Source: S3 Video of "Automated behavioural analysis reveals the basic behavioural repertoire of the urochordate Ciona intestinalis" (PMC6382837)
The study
The authors film free-swimming Ciona intestinalis larvae in small round agarose arenas (10 mm across, 3 mm high) under infrared light, track them automatically, and use clustering of speed, acceleration and turning to sort their movement into behavioural modes.

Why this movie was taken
It is an example of the tracking and mode classification on one larva. There is no fluorescent marker; the larva is seen by infrared illumination, dark on a pale background. Blue text is the mode assigned at that moment ("NA" in the first frame, where none is given). Coloured dots mark the tracked position, mostly the head, over a 50-frame window: red for the 25 preceding positions, green for the 25 following (a figure legend in the paper gives the reverse). Single panel, 300 frames. Behaviour recordings were made at 30 frames per second; playback speed, larval age, temperature and treatment are not stated for this movie. No scale bar or clock.

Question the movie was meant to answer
How does the tracked larva move over time, and which mode labels are assigned to it?

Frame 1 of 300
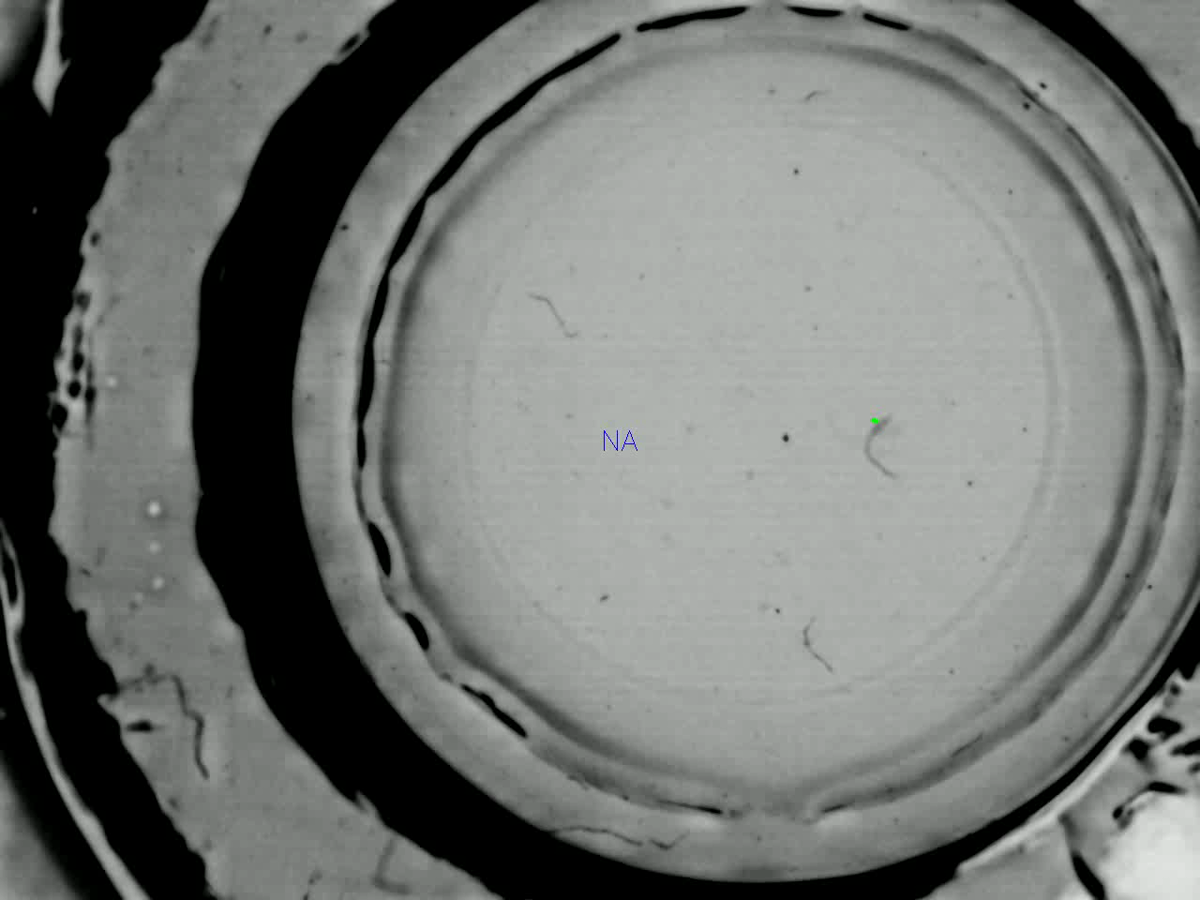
A single Ciona larva, a tadpole about a millimetre long, is free in a shallow seawater arena. Its trunk carries the adhesive palps and a brain vesicle with a gravity-sensing otolith and a light-sensing ocellus. Its tail is the motor: a notochord stiffens it, and a band of muscle cells runs along each side. From other work, a nervous system of only about 200 neurons drives it, with cholinergic motor neurons in the motor ganglion exciting the muscle and inhibitory neurons helping the two sides alternate. Alternating contractions give swimming, while one-sided contractions give flicks and turns. The infrared light probably barely excites the ocellus, so much of the behaviour should be spontaneous. The experiment asks how this small circuit's output divides into recurring modes.

At this moment the larva lies away from the wall, its tail bent into a C to one side of the trunk. That fits a one-sided contraction, but a relaxed, curved tail would look the same in one frame. No mode is assigned. The tracked positions sit in one tight cluster at the trunk; with no earlier positions available, these should be upcoming ones, suggesting that the larva will hardly travel over the next 25 frames.

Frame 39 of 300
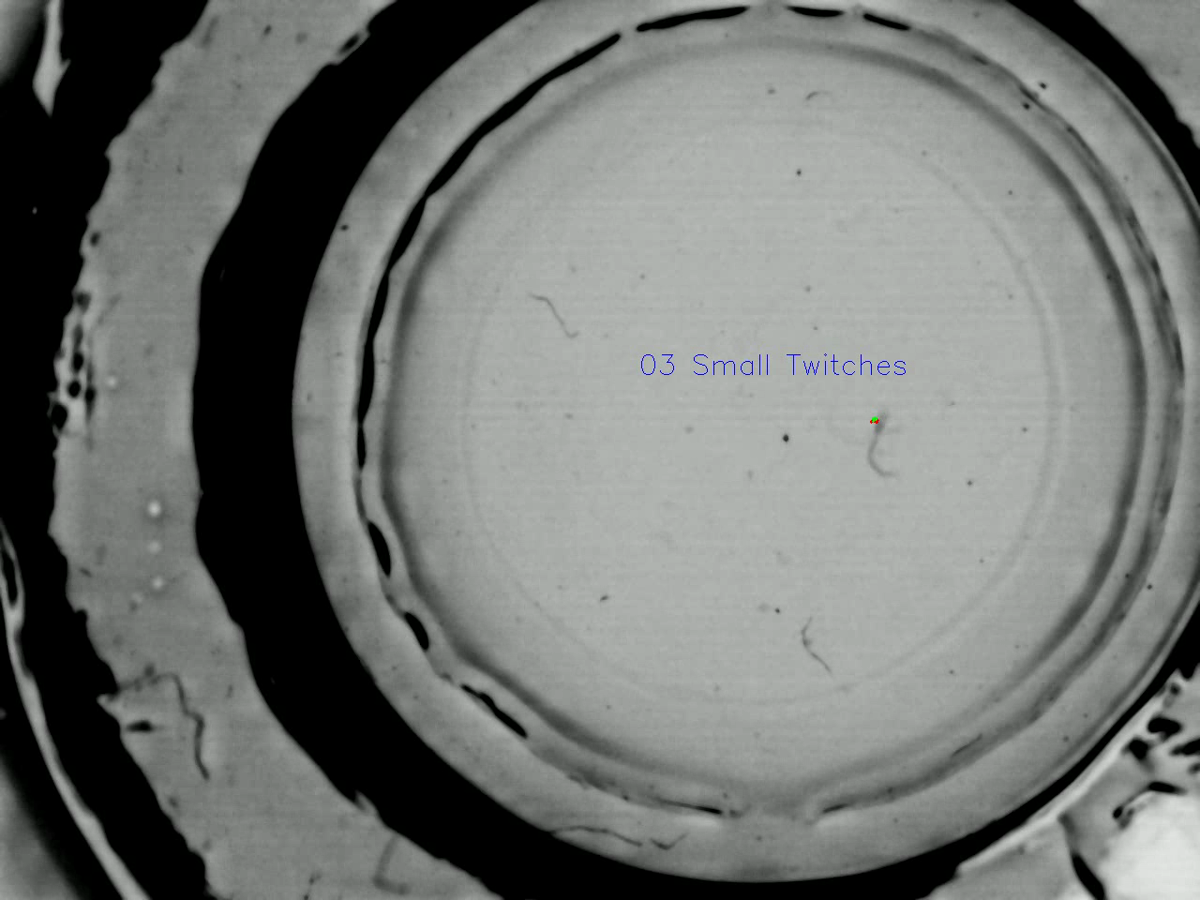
The larva is flicking its tail in place rather than swimming. The first C opens by frame 9, a second bend peaks at frames 18-19, and a third, the deepest, at frame 38, all to the same side. The last rises from nearly straight in two frames, under 0.07 s if playback matches recording, and pulls trunk and tail together into a C. So abrupt a rise favours active contraction of one muscle band over the relaxed, curved tail I left open earlier. By frame 39 the front has already opened and the bend survives only as a hook toward the tip, so the bend passes from front to back.

At frames 30-31 the trunk and tail base swing briefly the other way, about 20 degrees past the tail's line. The opposite band therefore probably contracts too, but weakly, and there is no sustained left-right beat to give thrust. The trunk stays almost where it was, as the first cluster of positions predicted. The strong bends are 16-20 frames apart, roughly 0.6 s.

"Small Twitches" replaces NA at frame 26, once 25 preceding positions exist, so NA reflects an incomplete analysis window and not a different behaviour.

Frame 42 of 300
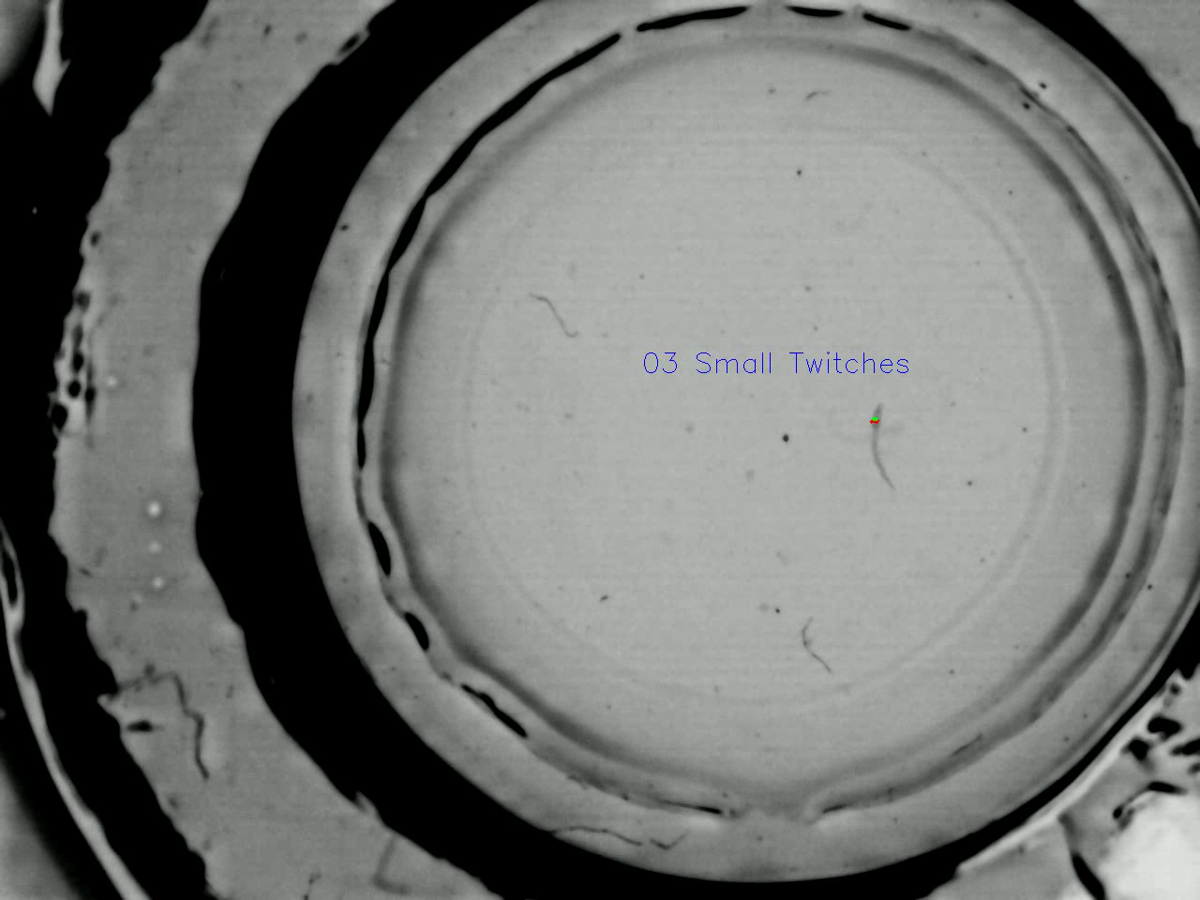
The larva is ending this flick: the contracted muscle band is letting go from front to back. The trunk and the front of the tail are already back in line at frame 40, while the tip is still hooked. The hook is gone by frame 41, and the tail then holds a shallow curve to the same side through frame 42. From the full C at frame 38 the recovery takes about 0.1 s if playback matches recording.

The opening slows without the body as a whole crossing the midline, which fits muscle relaxation plus notochord recoil damped by the water. A strong contraction of the opposite band would more likely carry the tail past straight, though a weak one cannot be excluded. The bend leaving at the tip also fits other work, in which excitation starts in the innervated muscle cells at the trunk-tail border and spreads backward through gap junctions [PMC5140270]. These consecutive frames show no left-right beat, and the larva gains almost no ground, consistent with the continued "Small Twitches" label.

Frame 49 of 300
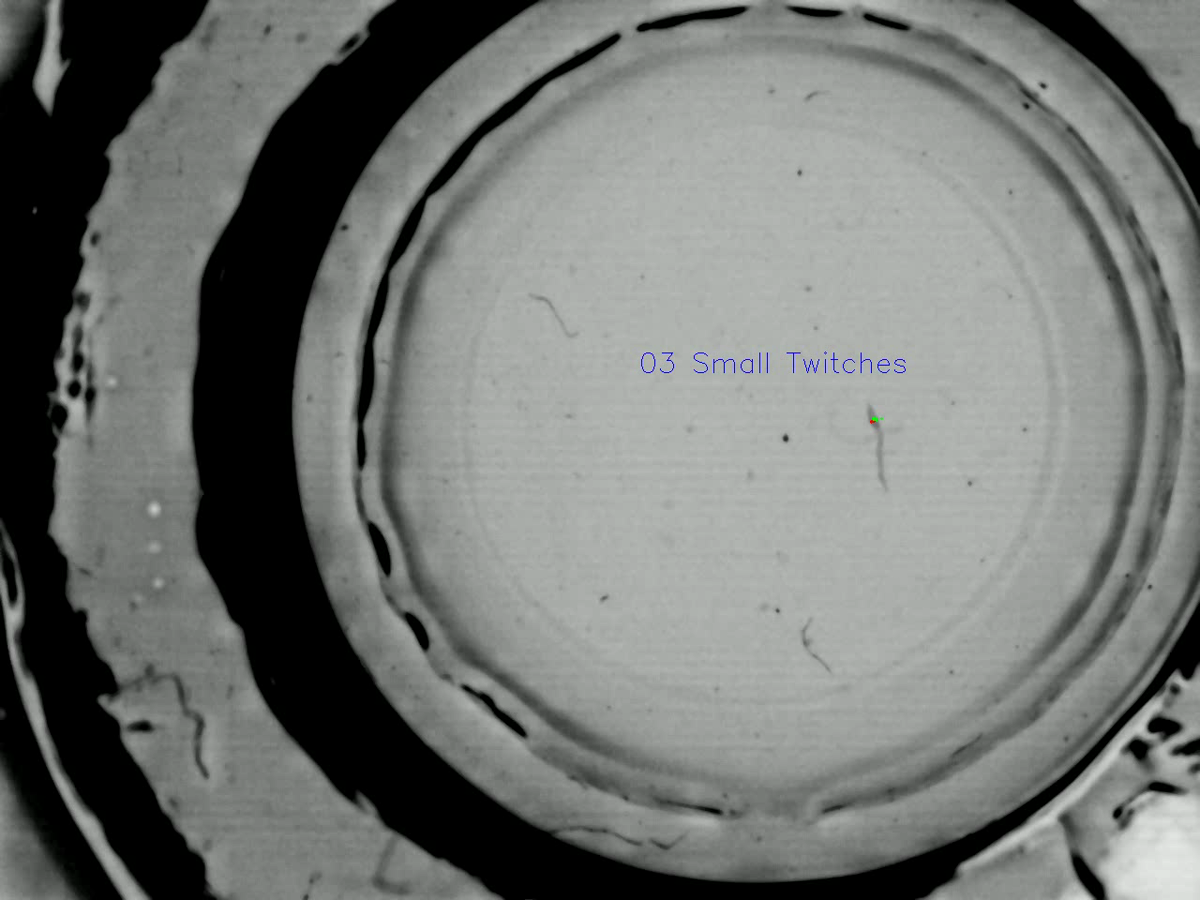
The larva stops merely relaxing and begins a weak bend toward the other side, which starts at the base of the tail. For the first three or four frames it holds the shallow curve left by the flick. The trunk then swings across by frame 48, while most of the tail straightens and by frame 49 only its tip keeps a trace of the old curve. The body is briefly a faint S, with the trunk-tail junction flexed opposite to the strong bends, as it was at frames 30-31.

Passive recoil should stop near straight in water this viscous for so small an animal, and would hardly resume after a pause. The muscle band on the other side therefore probably contracts, beginning anteriorly, as the wave of tail muscle activity does in other Ciona work [PMC5140270]. A slight roll of the body could mimic part of this, although the body's outline length barely changes. If it is active, both motor pools fire, but the opposing stroke is too weak to give thrust, so the larva stays in place under "Small Twitches".

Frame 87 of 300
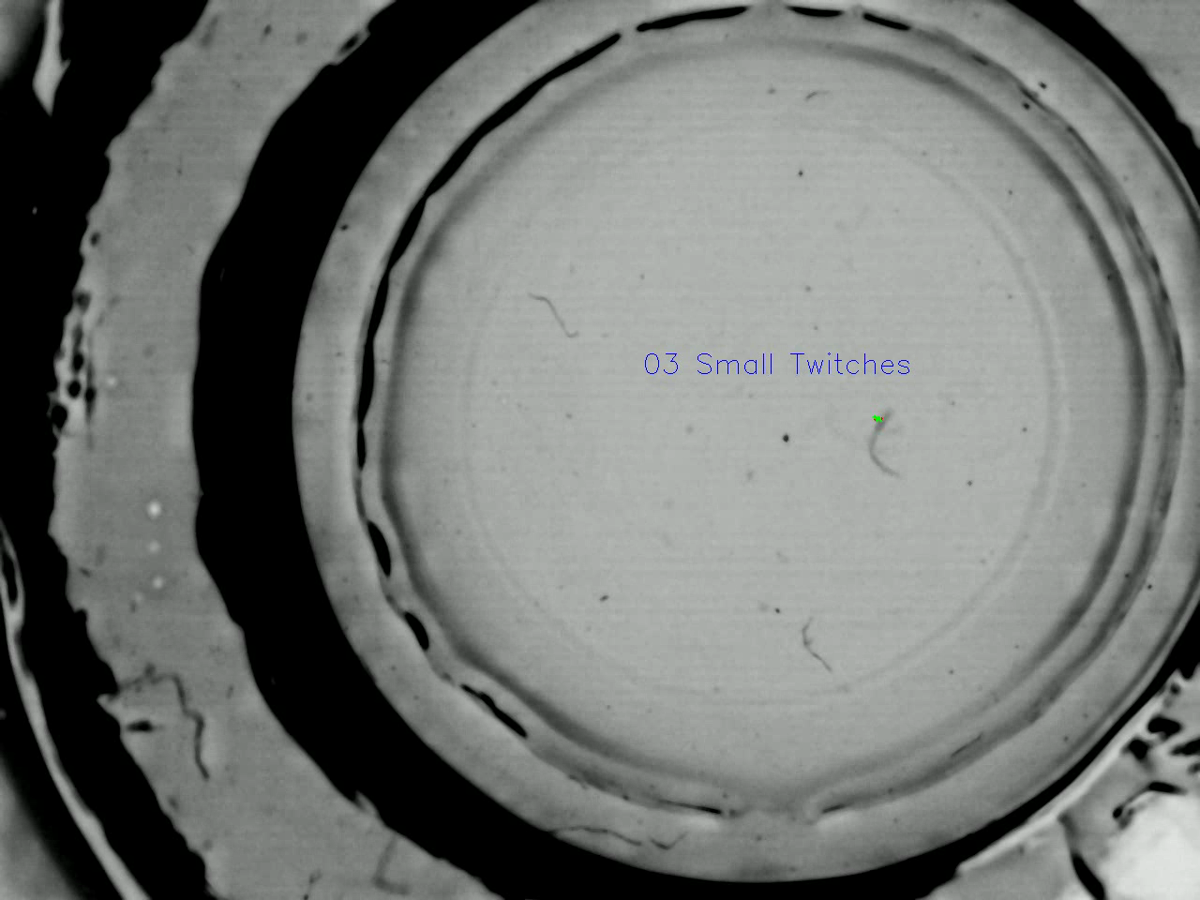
The larva returns to one-sided flicking and makes two strong flicks. The weak opposite flexion does not grow into a left-right beat. From frame 55 the tail curves slowly to the original side, reaching a moderate arc by frame 68, then deepens quickly into a full C at frame 71. The bend slides toward the tip through frames 72-74 as the trunk straightens. The tail then holds a shallow curve through frame 84 before folding again at frames 86-87, the front first and the middle next, with the trunk drawn over too.

The slow build before frame 71 and the two-frame rise at frame 86 suggest that motor drive to one band varies in how fast it is recruited. In other Ciona work the muscle cells of each side are joined by gap junctions [PMC5140270], so one band can act almost as a unit.

Strong bends are now 15-33 frames apart, so the flicks look irregular rather than paced by a fixed rhythm. The larva stays in place, and "Small Twitches" persists through both large bends. The label is computed from about 50 frames of tracked position, and that point hardly moves when the body folds around it.

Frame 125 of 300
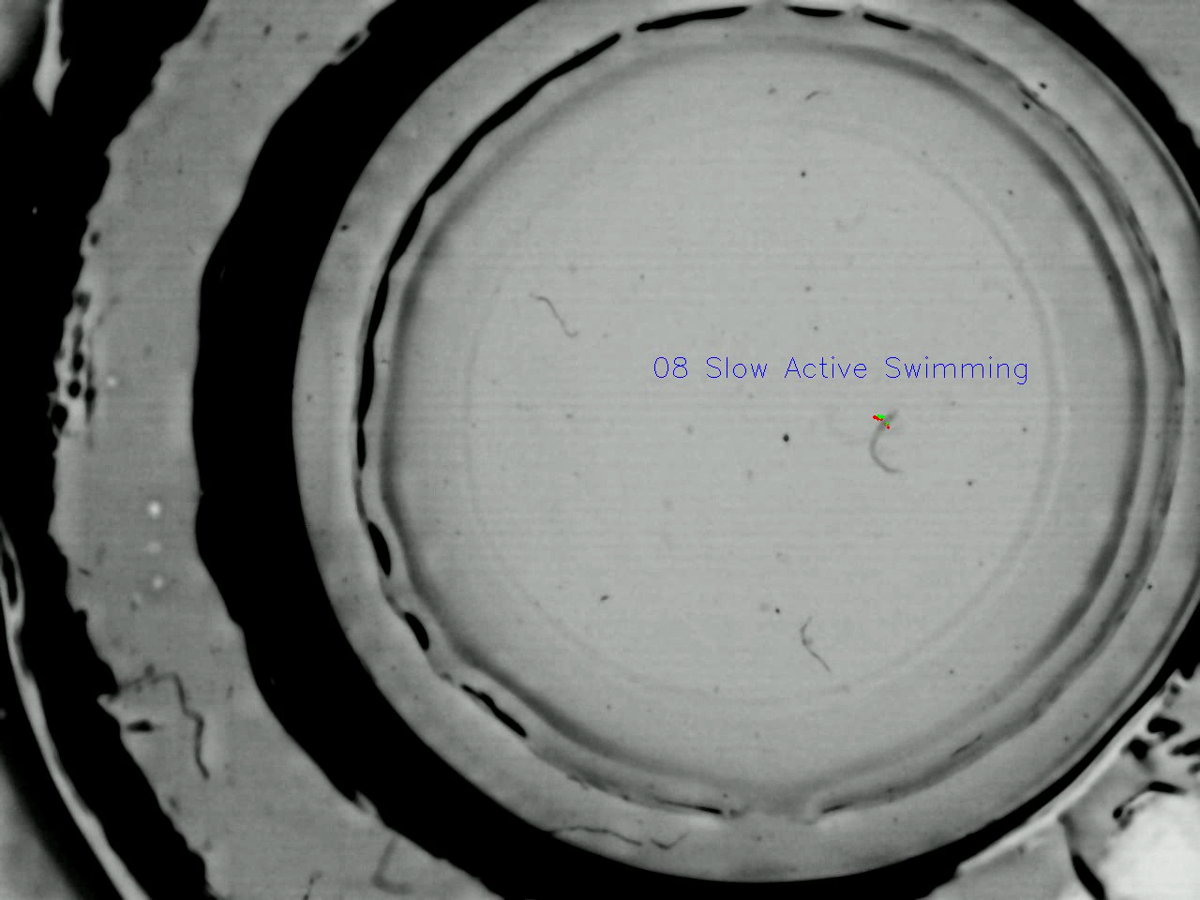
The larva makes a series of flicks that grow until it folds almost double, still without travelling. The C of frame 87 is nearly open by frame 89. A sharp flick follows at frames 95-96, passing out through the tip by frame 98, and the tail then stays close to straight through frame 107. Bends at about frames 110 and 116 follow without full straightening between them, and at frame 121 the body folds much further in a single frame. By frame 123 it forms the deepest C so far, about 147 degrees between trunk and tail tip, and it is only starting to open at frame 125.

Such a jump, in about 0.03 s if playback matches recording, needs active contraction of the concave-side muscle band. Because the band had not relaxed after the bends at frames 110 and 116, the contractions may add to one another, which would explain the depth; stronger motor drive alone is also possible.

The label changes to "Large Twitches" at frame 88 and shows "Slow Active Swimming" only at frames 120 and 125. No alternating beat or net progress is visible. The deep fold throws the tracked point toward the concave side, which probably raises its measured speed enough to change the class.

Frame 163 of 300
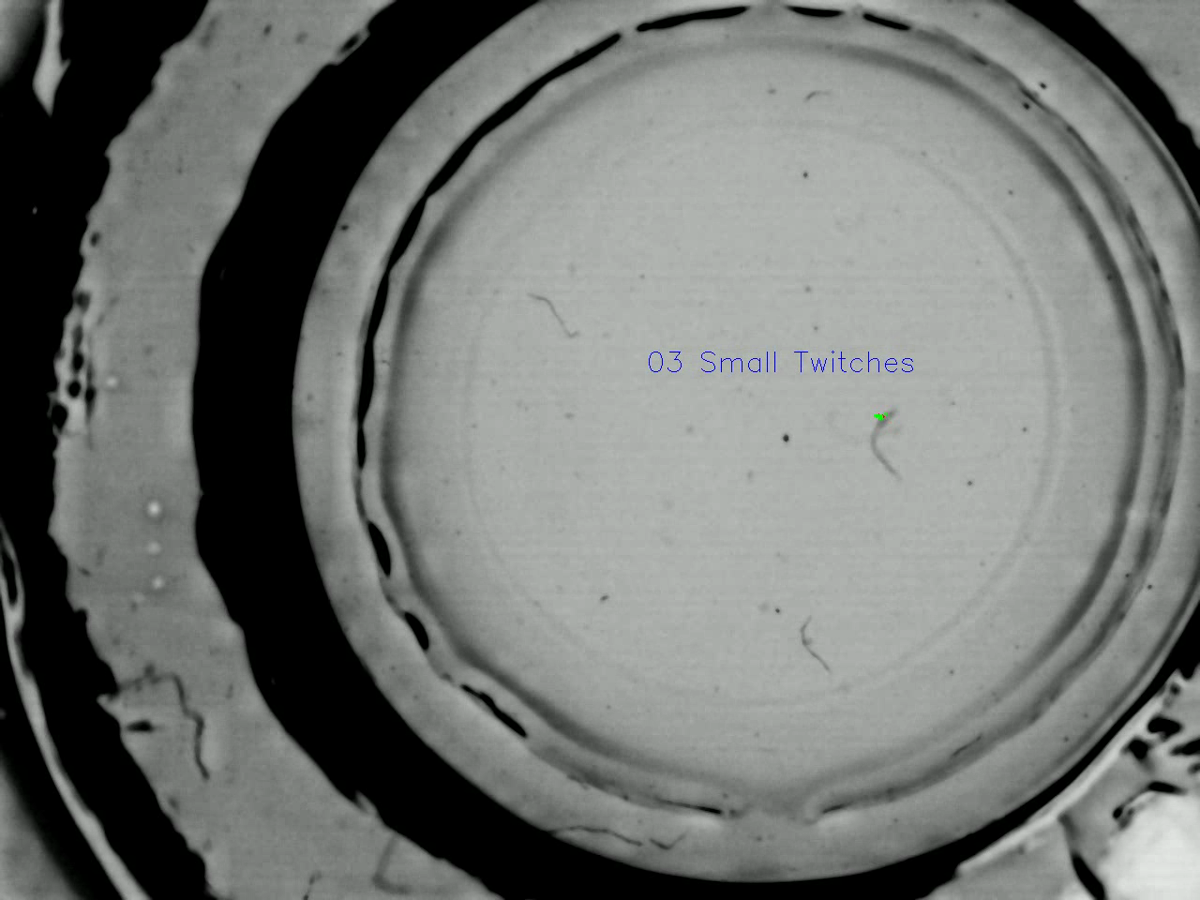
The larva releases its deepest fold and goes on flicking to the same side, with each new bend forming very fast. The C of frame 125 opens over about six frames and is nearly straight by frame 131. The body then folds again at frames 135-136, most of the bend appearing in one frame, and by frame 138 only a hook at the tip is left. Smaller folds follow at frames 144-145 and at frame 163. Rises this fast, about 0.03-0.07 s if playback matches recording, favour active contraction of the concave-side muscle band.

Each fold starts near the trunk while the distal tail is still fairly straight, and those at 135 and 144 then pass backward. That fits drive entering the anterior muscle and spreading along the band. After two of them, at frames 139-141 and 147, the trunk tips slightly to the other side, so the opposite band probably adds a weak stroke.

The folds are 9-20 frames apart, with the tail held nearly straight through about frames 148-158, so the timing is irregular. The trunk tip swings each time without net travel, arguing against palp attachment. The label is back to "Large Twitches" from frame 127 and "Small Twitches" from frame 157.

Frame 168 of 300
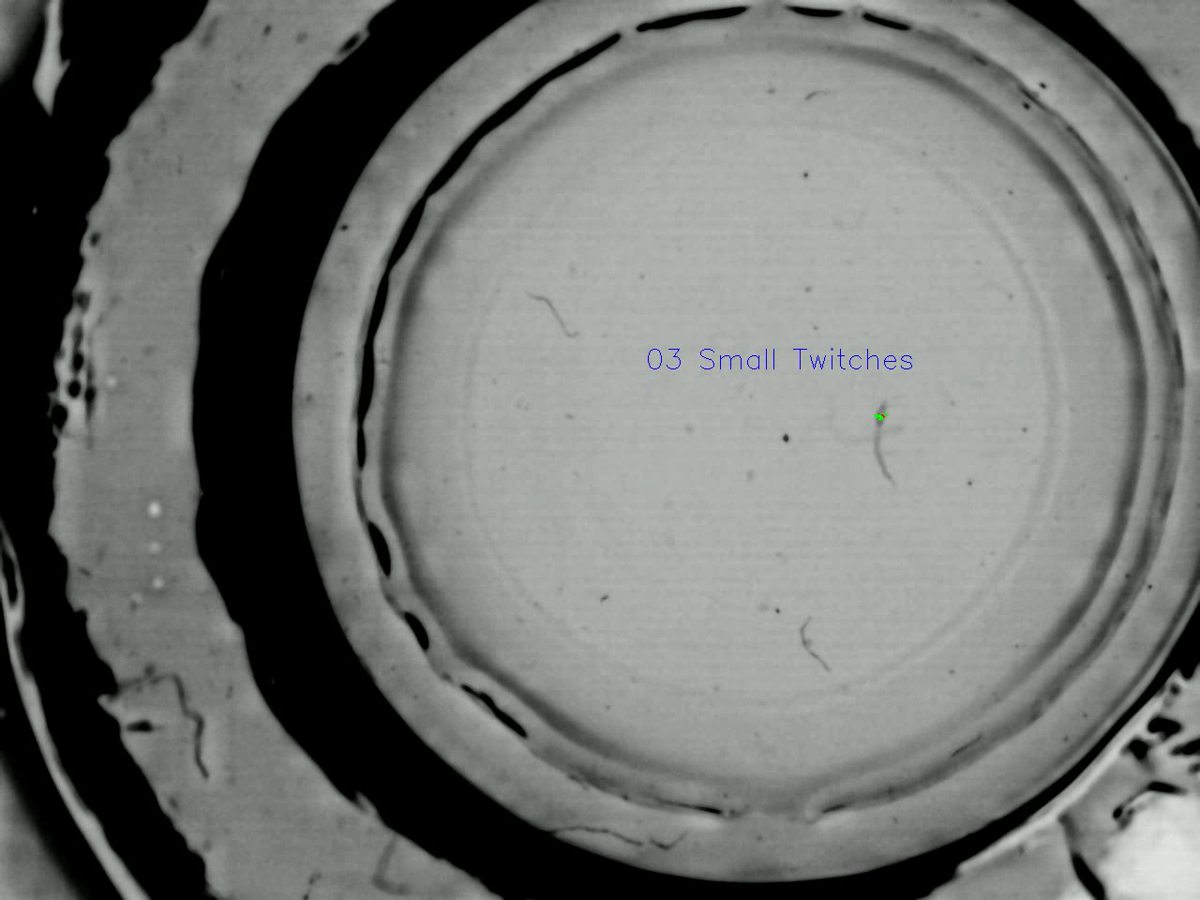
The larva releases the fold, and the tail springs open much as it did after frame 39. The bend barely loosens in the first frame. Over the next two the trunk and front of the tail come back into line while the curve moves toward the rear, and by frame 166 only a shallow distal curve is left. That is about 0.1 s if playback matches recording. The arc then deepens slightly through frame 168, with the trunk leaning a little into it again.

Opening that stops at about the midline fits relaxation of the contracted muscle band plus notochord recoil, though a weak, brief contraction of the opposite band could help. The slight return of the arc could be low remaining tension in the usual band or the tail settling toward a curved rest.

No clear opposing stroke follows, and the larva gains no ground. "Large Twitches" appears only at frame 167, after most of the opening, so that one-frame switch probably reflects a threshold in the 50-frame analysis window and not a new motor act.

